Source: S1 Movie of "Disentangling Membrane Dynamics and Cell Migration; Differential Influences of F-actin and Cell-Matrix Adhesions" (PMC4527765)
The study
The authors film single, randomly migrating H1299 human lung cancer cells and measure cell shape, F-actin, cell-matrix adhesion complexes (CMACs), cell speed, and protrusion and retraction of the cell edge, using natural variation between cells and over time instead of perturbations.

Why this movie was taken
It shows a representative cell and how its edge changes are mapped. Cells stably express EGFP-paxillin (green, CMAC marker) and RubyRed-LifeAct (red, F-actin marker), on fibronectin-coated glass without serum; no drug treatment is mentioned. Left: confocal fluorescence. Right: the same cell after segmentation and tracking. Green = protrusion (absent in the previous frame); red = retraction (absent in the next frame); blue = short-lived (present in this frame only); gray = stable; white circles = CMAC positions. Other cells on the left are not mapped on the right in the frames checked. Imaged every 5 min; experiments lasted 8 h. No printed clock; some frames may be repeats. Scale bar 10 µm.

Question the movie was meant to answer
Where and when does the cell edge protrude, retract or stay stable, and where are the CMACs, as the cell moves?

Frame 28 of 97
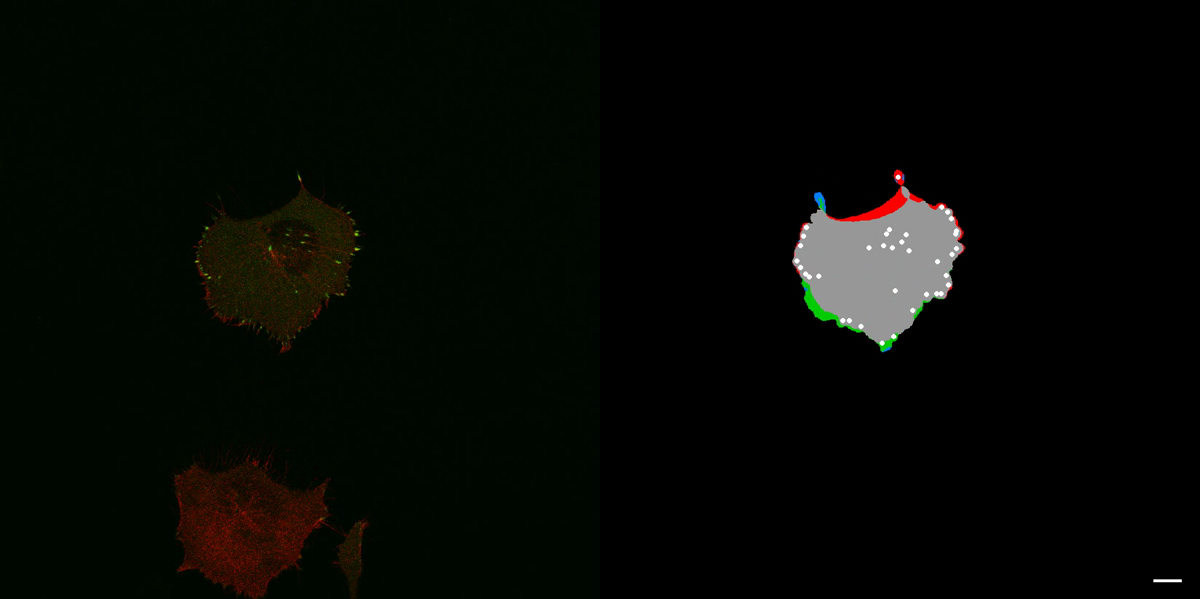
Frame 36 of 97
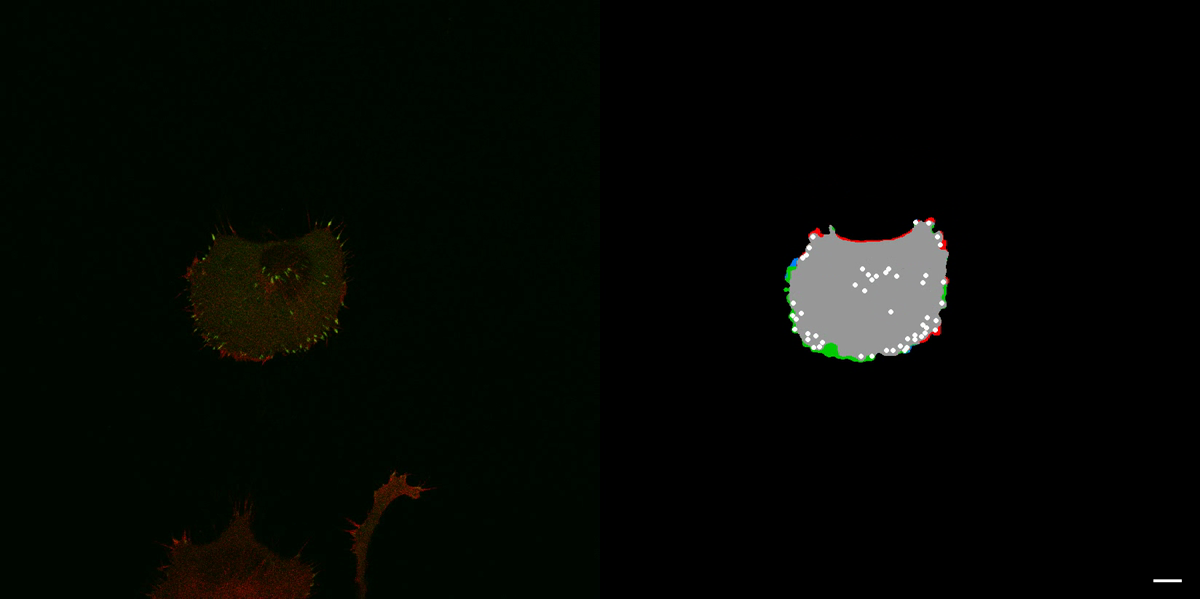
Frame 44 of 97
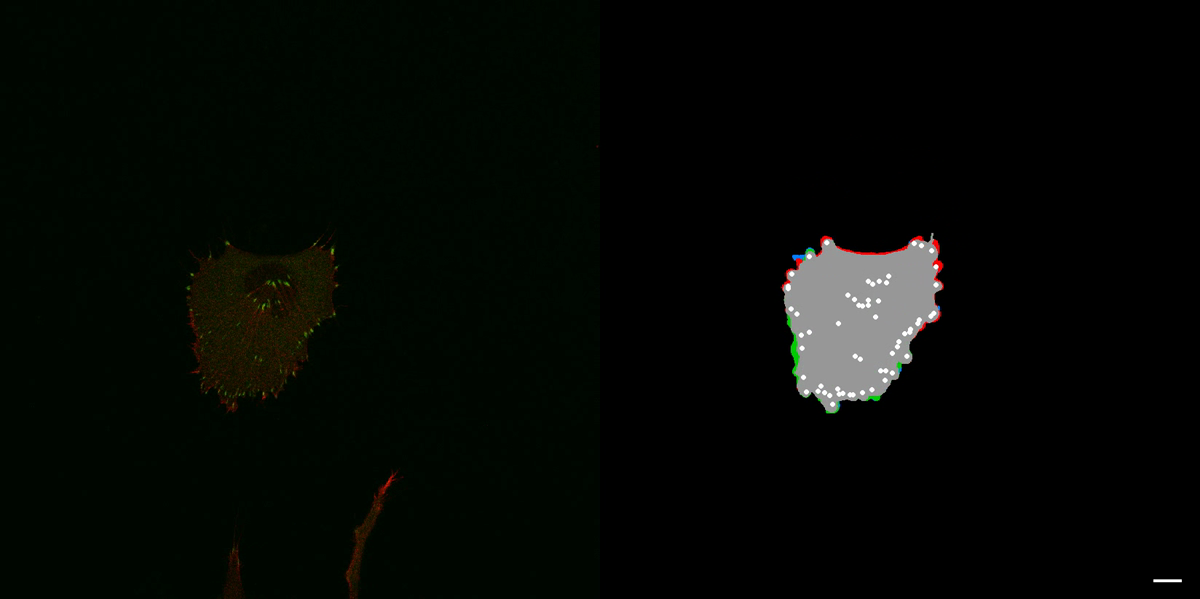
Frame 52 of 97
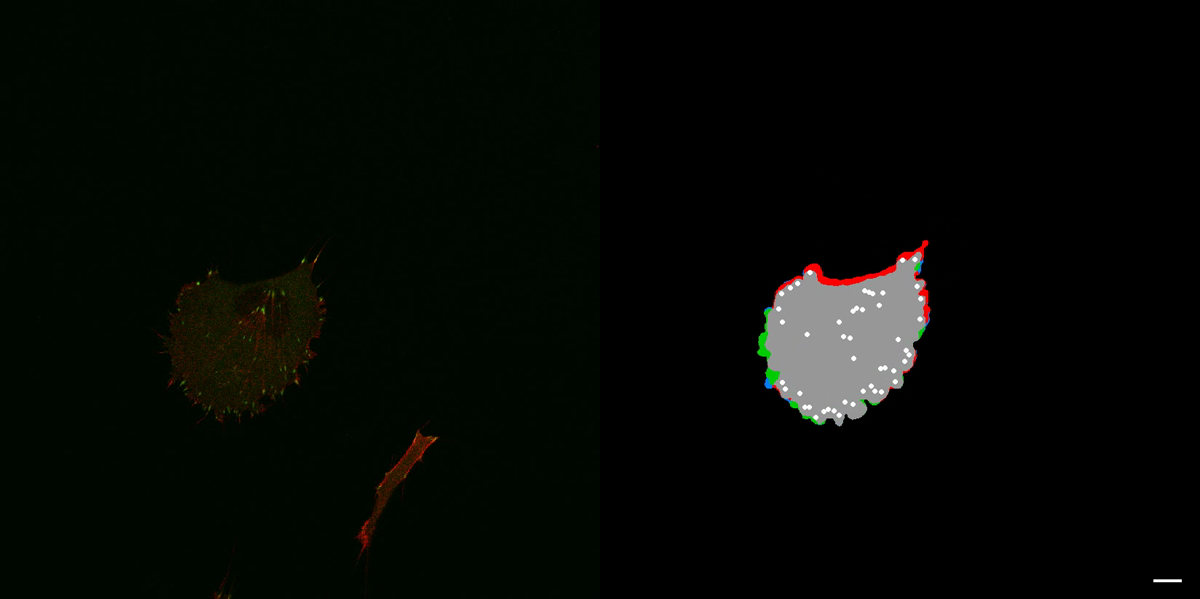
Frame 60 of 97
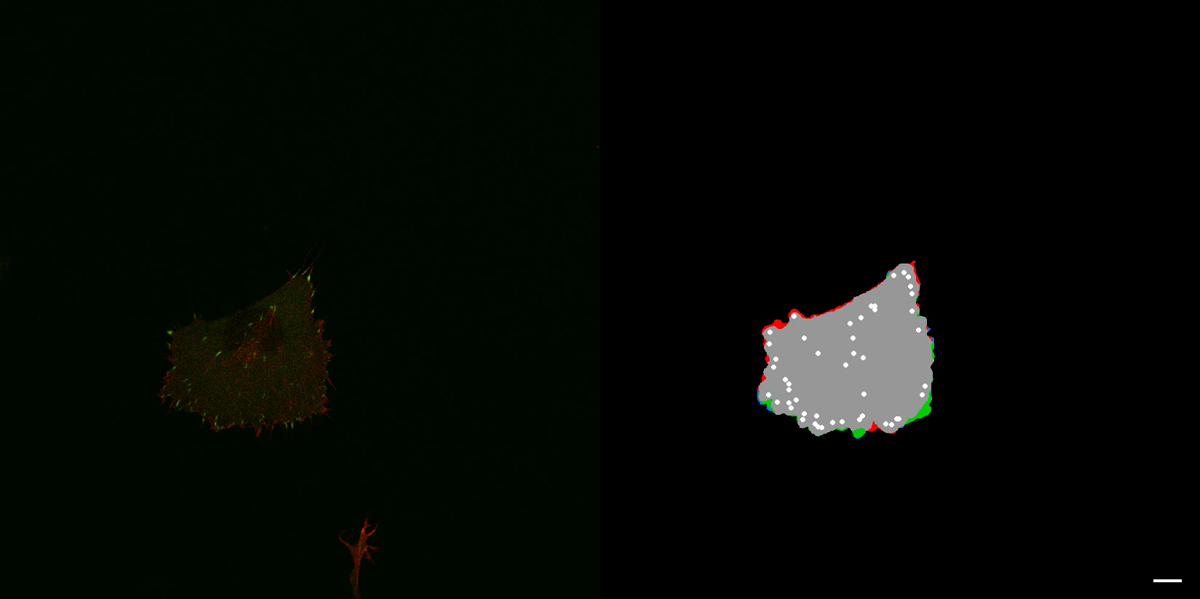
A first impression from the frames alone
CMAC-tipped threads reappear behind the cell along the path of spikes that had already withdrawn. Seen: the rear spike at frames 28-29 is gone from that line in the mapped frames 31-32, yet a detached-looking thread with a mapped CMAC is present near the same place at frame 34. At frame 66 a CMAC-tipped thread stands almost where a small corner and bump were at frames 59-62, although the mapped margin at 64 lacks it. A thread also appears at the other corner at frame 28, near the spike lost after 25. Notes treated these individually as probable retraction fibres. Established: retraction fibres remain attached to matrix and can retain adhesion proteins. Inference: fibres and paxillin-bearing tips may outlast retraction and be refilled with actin, or may be forming migrasome-like structures. Repeated threshold crossing of a continuously present thin fibre is the main alternative.

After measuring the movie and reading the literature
Threads left behind a cell briefly regain paxillin
As one cell crept away it left thin threads stuck to the glass, and on three threads the adhesion protein paxillin faded and then returned about 20 minutes later, near where an earlier adhesion had been.

What could not be tested comes first. The movie has no integrin or membrane label, one focal plane and five minutes between frames. So the cause, and whether the cell briefly spread back between frames, are unknown.

When a cell creeps forward, its rear leaves thin stuck threads, retraction fibres. The first reader saw adhesion-tipped threads seem to vanish and return. The return is real in three threads of one cell; one of the three had been matched to the wrong spike. The vanishing is largely a mapping effect: the map uses paxillin alone, and a thread holding actin but little paxillin drops out.

The clearest case is the right-hand thread. It remains a dim actin line at frames 30-32. At a fixed point on the glass, paxillin reads 38.9 at frame 29, about 10 at frames 30-32 (empty glass 8, maximum 10), 25.5 at frame 33 and background by frame 36. LifeAct doubles. The spot lies about 11 um from the cell edge and 1-2 um from its last bright position. The outer thread holds its line while the inner part swings sideways; whether the spot carries load is untested.

At the left corner paxillin returns at frame 65 within a pixel of its frame-61 position, with an actin patch at the base. Continuity of this thread at frames 62-63 rests on the eye. The frame-28 thread also regains paxillin at an old site. A fourth thread faded without recovery, so three of four traced threads reloaded, but they were hand-picked.

Bleaching and display changes are excluded. The image is 11-15% sharper at frames 33-34, too little for the rise seen, but a local change in thread height remains possible, as does a new filopodium. About a quarter of all rear map re-entries show no clear paxillin rise and may be flicker.

Both other movies contain paxillin returning on vacated ground, three events at two sites, but in neither could a dim thread be shown just before. They therefore do not confirm reloading.

The source text searched does not discuss this, and Fig 2, the same cell, shows only one time point. The principle is published: PMC10920918 shows adhesions turning into paxillin-free retraction fibres and paxillin returning on respreading. What is left as new is one clear event without visible respreading: a new case of a known kind. TIRF every 10-30 s with labelled beta5 integrin, a membrane dye and paxillin would decide it.

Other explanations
(1) New filopodium growing along or beside the old fibre: about 15%. For: actin patch at the C base; sideways move in A; in the other movies no thread is detected just before. Against: in A the outer thread stays on the old line within 1 px and LifeAct is visible throughout.
(2) Local focus or thread-height change: about 10%. For: the A thread swings at f33 and image texture is 11-15% sharper at f33-34. Against: in A paxillin rises about 8-fold and LifeAct 2-fold as a discrete spot; but in C the two rise similarly (about 2.6- and 3-fold), so this argument holds only for A.
(3) Segmentation flicker on a constant thread (the reader's main alternative): about 5% as the whole cause, since raw signal rises. It does explain the apparent absence: the mask uses EGFP-paxillin only.
(4) Migrasome: about 3%. No round swelling and paxillin gone in 10-15 min; no membrane or TSPAN4 marker, so not formally tested.
(5) Compression artefact: about 2%.

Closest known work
PMC10920918 (Lukas 2024; opened, passages) is the nearest. Same: focal adhesions become paxillin-negative retraction fibres on withdrawal, and paxillin is recruited back onto the still-attached fibre's beta5-integrin scaffold. Differs: C2C12 cells, integrin labelled, return as the cell respreads over the fibre. What is left as new is narrow: in event A (1 of 3) paxillin returns about 11 um from the cell edge with no respreading in the sampled frames; C is partly local respreading at the base.
PMC10881163 (opened, passages): Cdc42 loss gives ectopic rear protrusions; nothing on fibre reloading in those passages.
Abstracts only: PMC10397319, PMC5674152, PMC9950420 (migrasomes on retraction fibres); PMC4167701 (filopodial integrin adhesions maturing with lamellipodium cycles).

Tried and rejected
Mask-only reading: rejected, it makes a persisting thread look absent. Link from the frame-25 spike to the frame-28 thread: rejected, separate fibres. Census of 40 rear mask re-entries: paxillin up over 50% in 30 of 40 and LifeAct in 28 of 40 (11 and 10 of the 12 that reach 8 px or more), so about a quarter show no clear rise and may be threshold flicker; it also mixes threads with rear ruffles (f79-80, f90-91), and a rise is partly built into a paxillin-based mask, so it is not used as proof. Automatic detector: finds A, B and C but is dominated by ordinary protrusion and debris; used only for candidates. Bleaching, display scaling and repeated frames: rejected. Whole-field focus: too small, but local focus is not excluded.

